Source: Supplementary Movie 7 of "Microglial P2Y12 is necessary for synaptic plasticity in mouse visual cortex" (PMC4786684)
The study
The authors ask whether microglia, the resident immune cells of the brain, take part in experience-dependent plasticity in the visual cortex of adolescent mice, and what the purinergic receptor P2Y12 does in these cells. They image microglia in living, anaesthetised mice by two-photon microscopy and compare animals with and without the receptor.

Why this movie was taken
It is the control (P2Y12 wild type) for a matching recording from P2Y12 knockout mice, in a test of baseline behaviour without injury or eye closure. Microglia express GFP from the CX3CR1 reporter (CX3CR1-GFP/+; green), which shows their cell bodies and processes. The region is binocular visual cortex. Single panel, 12 frames, one every 4 min (stated as 48 min in total). For the analysis, 40 µm deep stacks were collected and 15 µm projections made for each time point. No clock or scale bar is visible in the frames supplied.

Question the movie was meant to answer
How do microglial cell bodies and processes behave over tens of minutes in the undisturbed cortex of a mouse with normal P2Y12?

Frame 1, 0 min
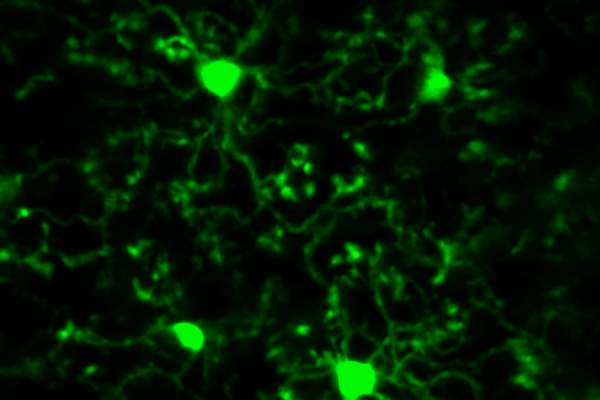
The microglia here are in the ramified, surveying form expected of uninjured cortex. Four compact cell bodies sit well apart, and each sends out thin, branching processes that fill the tissue between them. GFP made from the CX3CR1 locus fills the cytoplasm, so the thick somata shine far brighter than the fine branches; neurons, synapses and vessels are present but unlabelled. Many process ends are swollen or forked, and some curl into small rings, probably around unlabelled structures. Bright fragments with no visible parent are probably branches entering this thin projection from cells above or below. No soma looks amoeboid, and the processes do not converge on any one point, as they do towards a lesion.

In other work, microglia keep their somata nearly fixed while their processes extend and retract within minutes, using actin remodelling to sample synapses and the extracellular space. P2Y12 is a Gi-coupled receptor for ADP, and it steers processes towards nucleotides released by damage. Whether it also matters for this undirected surveillance is what comparison with the knockout tests. This wild-type recording sets the baseline: how much do tips and branches turn over, and do the somata stay put? One frame shows arrangement only, not motility.

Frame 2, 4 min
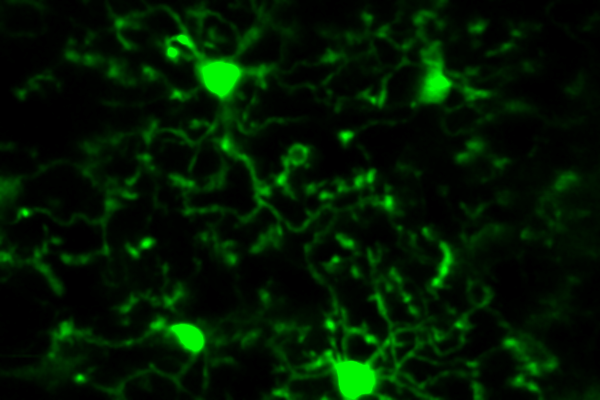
The microglia are surveying: within one 4 min interval they rebuild their fine endings while holding their somata and main branches in place. All four cell bodies keep their positions, and the long, kinked branch running from the upper-left cell toward the centre follows the same path. Its apparent far end differs, with a bulb now at the former bend and only faint signal beyond, consistent with retraction; the lowest cell's longest branch meets it there, so that ending could belong to either cell. The upper-right cell has a thin process reaching toward the centre, and its tip, barely swollen before, fills into a bright bulb. An upward branch of the lowest cell now ends in a fine fork. Of the rings, the central one persists but has lost bulbs beside it, while the one next to the upper-left soma has become separate bright swellings.

Because the scaffold stays fixed, tissue drift cannot explain most of this, though some endings may have left the projection depth. Local actin assembly and disassembly probably drives it. Gains and losses are scattered, with no shared target.

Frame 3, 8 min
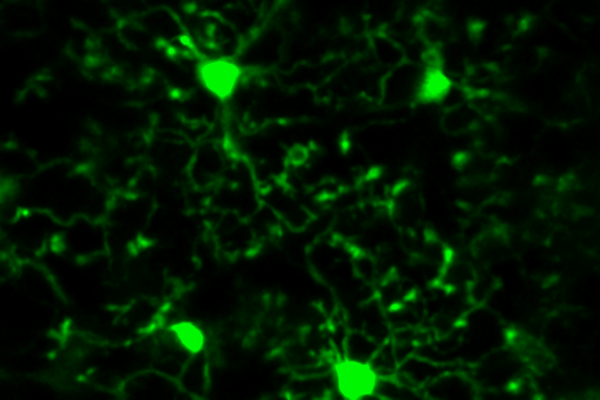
The microglia keep remodelling their endings on a fixed scaffold, often by reshaping a branch rather than adding or removing it. The lowest cell's upward branch loses the thick segment below its fork, and the fork seen at 4 min is no longer recognisable; compact swellings now lie beside the branch. To its right, the stout curved process narrows in the middle, stays bulbous near its top and puts out a short foot at its base. Cytoplasm is probably shifting along these branches as local actin builds or collapses protrusions.

Ring endings differ in lifetime. The loop at the end of the lowest cell's right-hand branch has opened into a two-armed fork, as if the arms had briefly enclosed something, whereas the central ring persists for a third frame. The upper-left cell's kinked branch is bright only to just beyond its turn, where it ends in a small hook. The limb that led outward from there has faded, which fits further retraction or a shift in depth, while the bulb farther out stays in place, dims and lengthens. All four somata hold position, and the tips still share no target.

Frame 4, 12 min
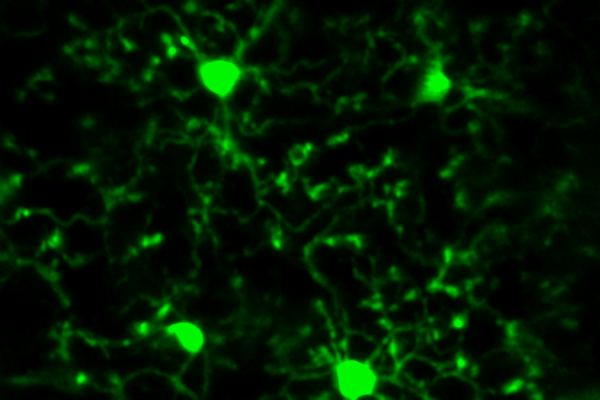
The lowest cell shows the clearest remodelling so far, with endings exchanged on upward branches whose shafts hold their course. Its longest branch thickens at its bend and now bears a side arm ending in a hooked bulb. A swelling lay nearby at 8 min, apparently on the neighbouring branch, whose end is now thin. The longest branch may therefore have sprouted as its neighbour withdrew, though a shift of that ending in depth could look similar. Closer to the soma, a forked tuft gives way to a straighter, beaded process with a single swollen tip.

The upper-left cell's kinked branch lengthens beyond its turn and loses its small terminal hook, so it is now extending. Above the lowest cell's territory, a new loop appears where compact bulbs lay, while the central ring persists. Local actin growth and collapse probably drive these opposing changes. The somata stay put, and the tips still share no target.

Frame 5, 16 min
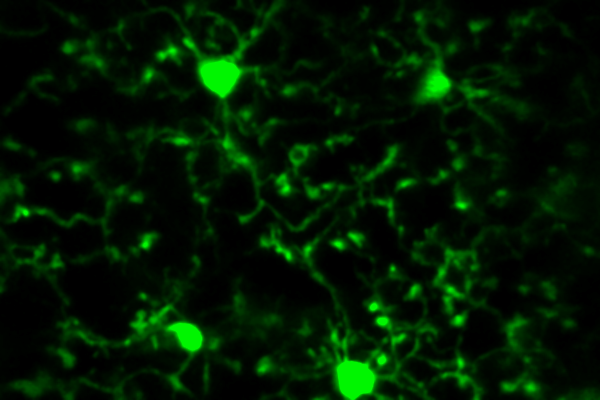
The lowest cell now undoes much of what it had just built, so a new ending here can be as short-lived as a single 4 min interval. The side arm on its longest branch is no longer continuous and leaves two separate bulbs near its former course, while the shaft and bend remain. The arm's thin neck may have collapsed or left the projection depth. Closer to the soma, the straight beaded process has shrunk to a short, thick stump, most simply by retraction, with its cytoplasm probably drawn back as the actin support came apart.

Growth elsewhere offsets these losses. The upper-left cell's kinked branch thickens beyond its turn and carries a clearer side twig with a swollen tip. On the other side of the lowest cell's bend, a single bulb gives way to a knobby, forked process. The loop new at 12 min is already replaced by a straight, thick ending, yet the central ring persists, perhaps a more stable contact. The somata stay fixed.

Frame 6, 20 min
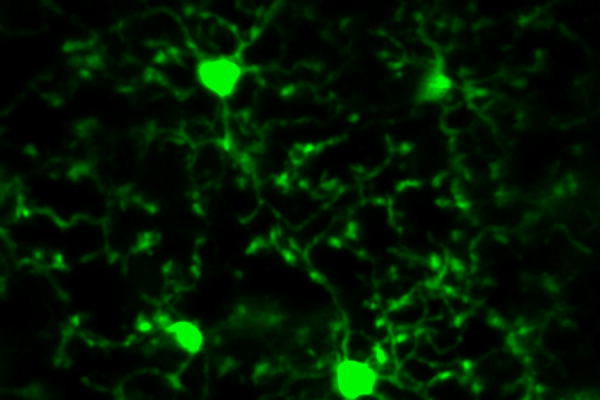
The lowest microglial cell redistributes its endings within its own territory, gaining reach on one side while its core stays put. On its right, compact bulbs give way to thicker, more continuous processes, one slanting outward into the cluster of endings there. Left of the bend, the knobby ending spreads into separate lobes.

Opposite changes occur nearby: a stout ending above the bend becomes thinner and longer, and the kinked branch thins beyond its turn. Cytoplasm probably flows into newly supported protrusions as others narrow, though shifts in depth may contribute.

The central ring persists, now with a bulb on its rim joined to a straight process. That process lies where the upper-right cell's thin process had been advancing since its tip swelled at 4 min, so this cell has probably reached a structure that also has a stalk on the upper-left cell's side. A faint beaded thread links the two bulbs from 16 min to the neighbouring branch, weakening my earlier suggestion that the longest branch sprouted a side arm. The somata remain fixed laterally, but the upper-right one begins to dim while its upward stem stays clear, so its depth relative to the projection may be shifting.

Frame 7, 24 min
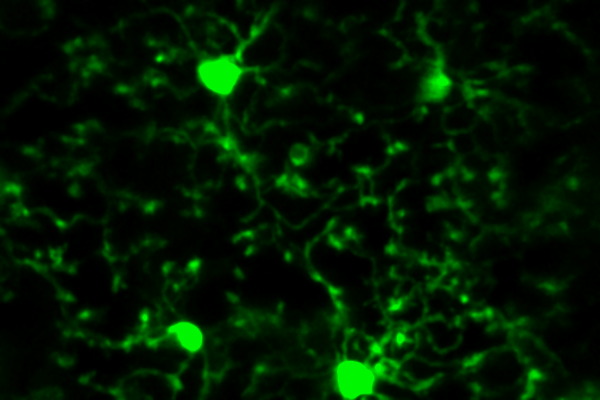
The lowest microglial cell now remodels close to its core as well as at its tips. Its longest branch keeps its course and bend, but the shaft thickens into new swellings partway to the soma. Left of the bend, the lobed ending is largely lost, leaving one separate bulb. Cytoplasm may be moving back as that ending collapses, though the frames cannot trace it, and a local protrusion or a shift in depth could also thicken the shaft. Next to the soma, short processes multiply and form small loops, and a bright, round swelling appears against the cell body.

On the cell's right, the outward-slanting process built by 20 min breaks up into a compact bright ending and thinner branches, so that gain was brief too. The curved process bounding a broad gap beside it persists.

The central ring outlasts its attachment on the upper-right cell's side: the straight process thins to a thread and the rim bulb is lost, leaving a ring that is brightest on one side. This supports a steadier contact, around something still unidentified. All four somata stay put laterally, and the gains still share no target.

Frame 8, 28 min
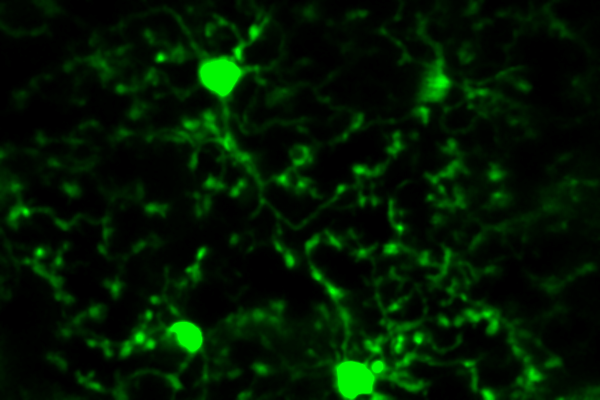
The upper-left microglial cell now builds up endings on several side branches while its kinked branch keeps its course. A downward twig, faint at 24 min beside a separate bulb, is thicker and runs almost continuously to an elongated swollen tip. Bulbs just to its left shrink or vanish at the same time. Farther out, the kinked branch gains a compact bulb, probably cytoplasm gathering where actin supports new growth.

The central ring keeps the thin stalk that joins it, through a bulb, to this cell's branch. This link has been traceable from the start, which makes the upper-left cell its likely owner. The rim is thick on one side and barely brighter than the interior on the other, so even this long-lived structure is being remodelled.

In the lowest cell, the tip of the longest branch has withdrawn or been redirected, leaving a blunt bend with a separate swollen piece beyond. Beside the soma, the round body from 24 min persists and becomes more sharply rounded as loops around it simplify. It is perhaps a swollen process; engulfed material cannot be inferred. The somata stay fixed laterally, and the upper-right one dims further.

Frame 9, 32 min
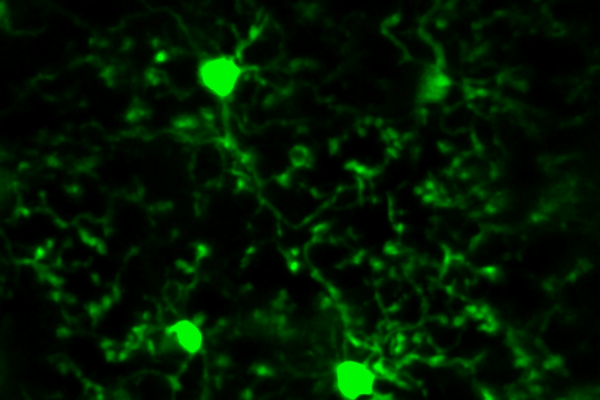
The lowest microglial cell now rebuilds the end of its longest branch, showing that the blunt bend at 28 min was a pause rather than a lasting withdrawal. A slender, swollen tip extends again beyond the bend, while the large swellings on the shaft shrink. Cytoplasm may have moved outward into the regrowing tip, though the frames cannot trace it. Beside the soma, the round body loses its outline and is drawn out into a thick process from the same spot, slightly dimmer than before. This favours a transient process swelling over a retained engulfed object, without proving it.

Farther right, an upright process gains a side arm, and a bright ending appears just beyond it. The upper-left cell's kinked branch loses its compact bulb as its far ending becomes broader and more continuous, with a clearer side twig.

The lower-left cell forms a small loop above its soma, and the central ring persists, still faint on one side. The upper-right cell's upward branches look thicker as its soma continues to dim, a pattern that suggests a depth shift there rather than lost GFP. The somata hold position laterally, and growth remains scattered.

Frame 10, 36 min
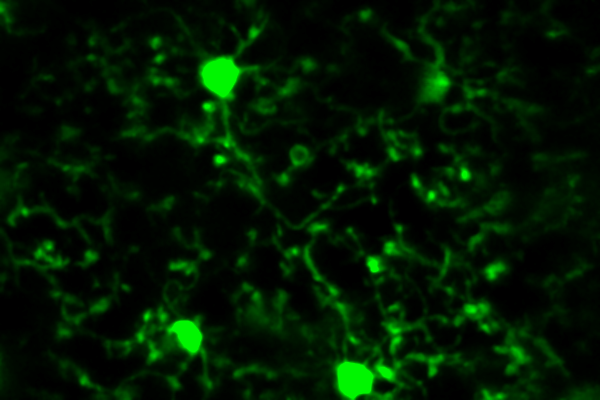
The lowest microglial cell now concentrates one ending as it trims others. On a thin stalk rising from its right-hand processes, a faint tip swells in place into a bright, compact bulb, and a fine twig with a small knob extends beyond it. Cytoplasm probably filled this tip as actin pushed out the twig, though a shift in depth could add brightness. Nearby, the side arm seen at 32 min is gone while its upright shaft remains, and the bright ending beyond broadens into two lobes. Beside the soma, the thick process shortens to a bright stump, so the outgrowth that began by 24 min is only now shrinking and has outlived many finer endings.

The upper-left cell gains two compact bulbs beside its kinked branch. The branch's far ending shrinks, leaving the side twig with a small knob, while a compact bulb returns farther along the shaft. The lower-left cell's new loop persists for a second frame, and the central ring is closed more evenly than at 32 min, so some looped endings outlast their neighbours. The somata stay fixed laterally, with no shared target.

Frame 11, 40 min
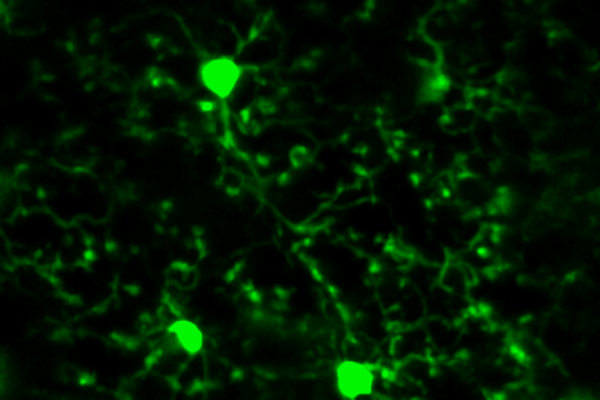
The upper-left microglial cell now gains ground where its territory meets that of the lowest cell. Its kinked branch carries a thick new arm from the turn, while the lowest cell's longest branch shortens to a small hook with a bulb. The swollen piece between them, which I assigned to the lowest cell at 32 min, now joins the upper-left cell's arm. Either one cell withdrew as the other extended, or that ending belonged to the upper-left cell; the projection cannot separate these. Farther out, the kinked branch's side twig thickens again, probably through renewed actin growth.

Closer to the upper-left soma, a bulb beside the branch gives way to a small loop of thin processes, and a new compact bulb appears on the other side of the branch. The central ring thins on one side into a C shape. This is the side opposite the one that was faint at 28 and 32 min, which suggests that the rim is being remodelled around its circumference rather than simply opening. The lowest cell's bright bulb shrinks within one interval. The somata stay fixed laterally.

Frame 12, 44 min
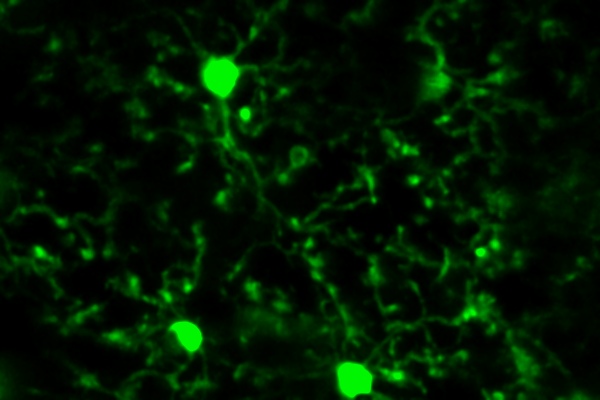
The lowest microglial cell swaps endings within its right-hand territory. A stalk that ended in a compact bulb now carries a thick, elongated head, and a faint curved thread beside it gains a swollen tip. Farther right, the cluster of endings spreads into a bushy tuft while the arched process above it is largely lost, leaving a short upright piece. Local actin growth and collapse probably drive both, though depth shifts may add to the losses.

The upper-left cell's new arm thins, so its gain at the shared border was brief, while its far ending thickens into a bar between two branches. The lower-left cell's loop gives way to an upright process. The central ring is closed again, so the C shape at 40 min was not lasting opening.

Over 44 min, the somata and main branches hold while most endings turn over within a few intervals, without converging: undirected surveillance. P2Y12's contribution needs the knockout comparison.

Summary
Microglia in this undisturbed cortex survey from fixed posts. Four cells hold their somata and main branches while rebuilding fine endings, probably by local actin assembly and collapse. From 0 to 4 min, tips already fork, swell and withdraw on a steady scaffold. In every 4 min interval, about 41-45% of the bright process area is newly gained and a similar share is lost, so the total stays within about 5%. Lifetimes vary. In the lowest cell, a beaded process beside its soma at 12 min is a stump by 16 min, whereas a round swelling there at 24 and 28 min is drawn out into a process by 32 min and only then shrinks. Its longest branch keeps its proximal course, but its tip is blunt at 28 min, extends at 32 min and is a short hook at 40 min. The upper-left cell's kinked branch likewise keeps its path as its endings change, gaining an arm at 40 min that thins by 44 min. One small ring persists throughout, although its rim thins on one side at 28 to 32 min and on the other at 40 min. Gains and losses stay scattered, without convergence on any point, as expected of undirected surveillance rather than an injury response.

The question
The movie answers the question partly. With normal P2Y12, somata stay in place laterally and main branches largely keep their courses, while about a third of all places ever occupied by a process are occupied in only one frame. The upper-right soma dims steadily from 20 min, so a depth shift there is likely. Three limits remain: thin projections confuse retraction with leaving the imaged depth, so the turnover figures include depth changes; 4 min sampling misses faster events; and these are few cells from one anaesthetised animal. The matching knockout recording shows broadly similar turnover by the same measure, but one movie of each cannot settle P2Y12's contribution. In young rat tissue, blocking P2Y12 left surveillance unchanged while preventing outgrowth to damage (PMC5783715).

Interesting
1. The central ring outlasts most neighbouring endings (0 to 44 min). It could be a stable wrap around a neurite or another small structure; a vessel is less likely, because the ring is only about a third to half as wide as a soma. Its persistence is fairly certain, and a stalk to the upper-left cell is traceable throughout. Around 20 min a process probably from the upper-right cell also touches it, so two cells may share the site. Co-labelling neurons and vessels, then electron microscopy of the same site, would test this.

2. The upper-left cell's arm appears at 40 min as the lowest cell's longest branch shortens, then thins by 44 min. Neighbours may negotiate territory through contact repulsion. My confidence is low, because branch ownership is ambiguous. Multicolour microglia imaged in full stacks could separate the cells, and ablating one would test for expansion, although injury would complicate the result.

3. Many endings swell into bulbs that vanish within one or two frames, such as the lowest cell's bright tip at 36 min. These may be cytoplasm filling a sampling site or a stalled retraction. I am moderately sure the swelling is real, but not of its cause. Faster volumetric imaging with actin and synapse reporters would help.

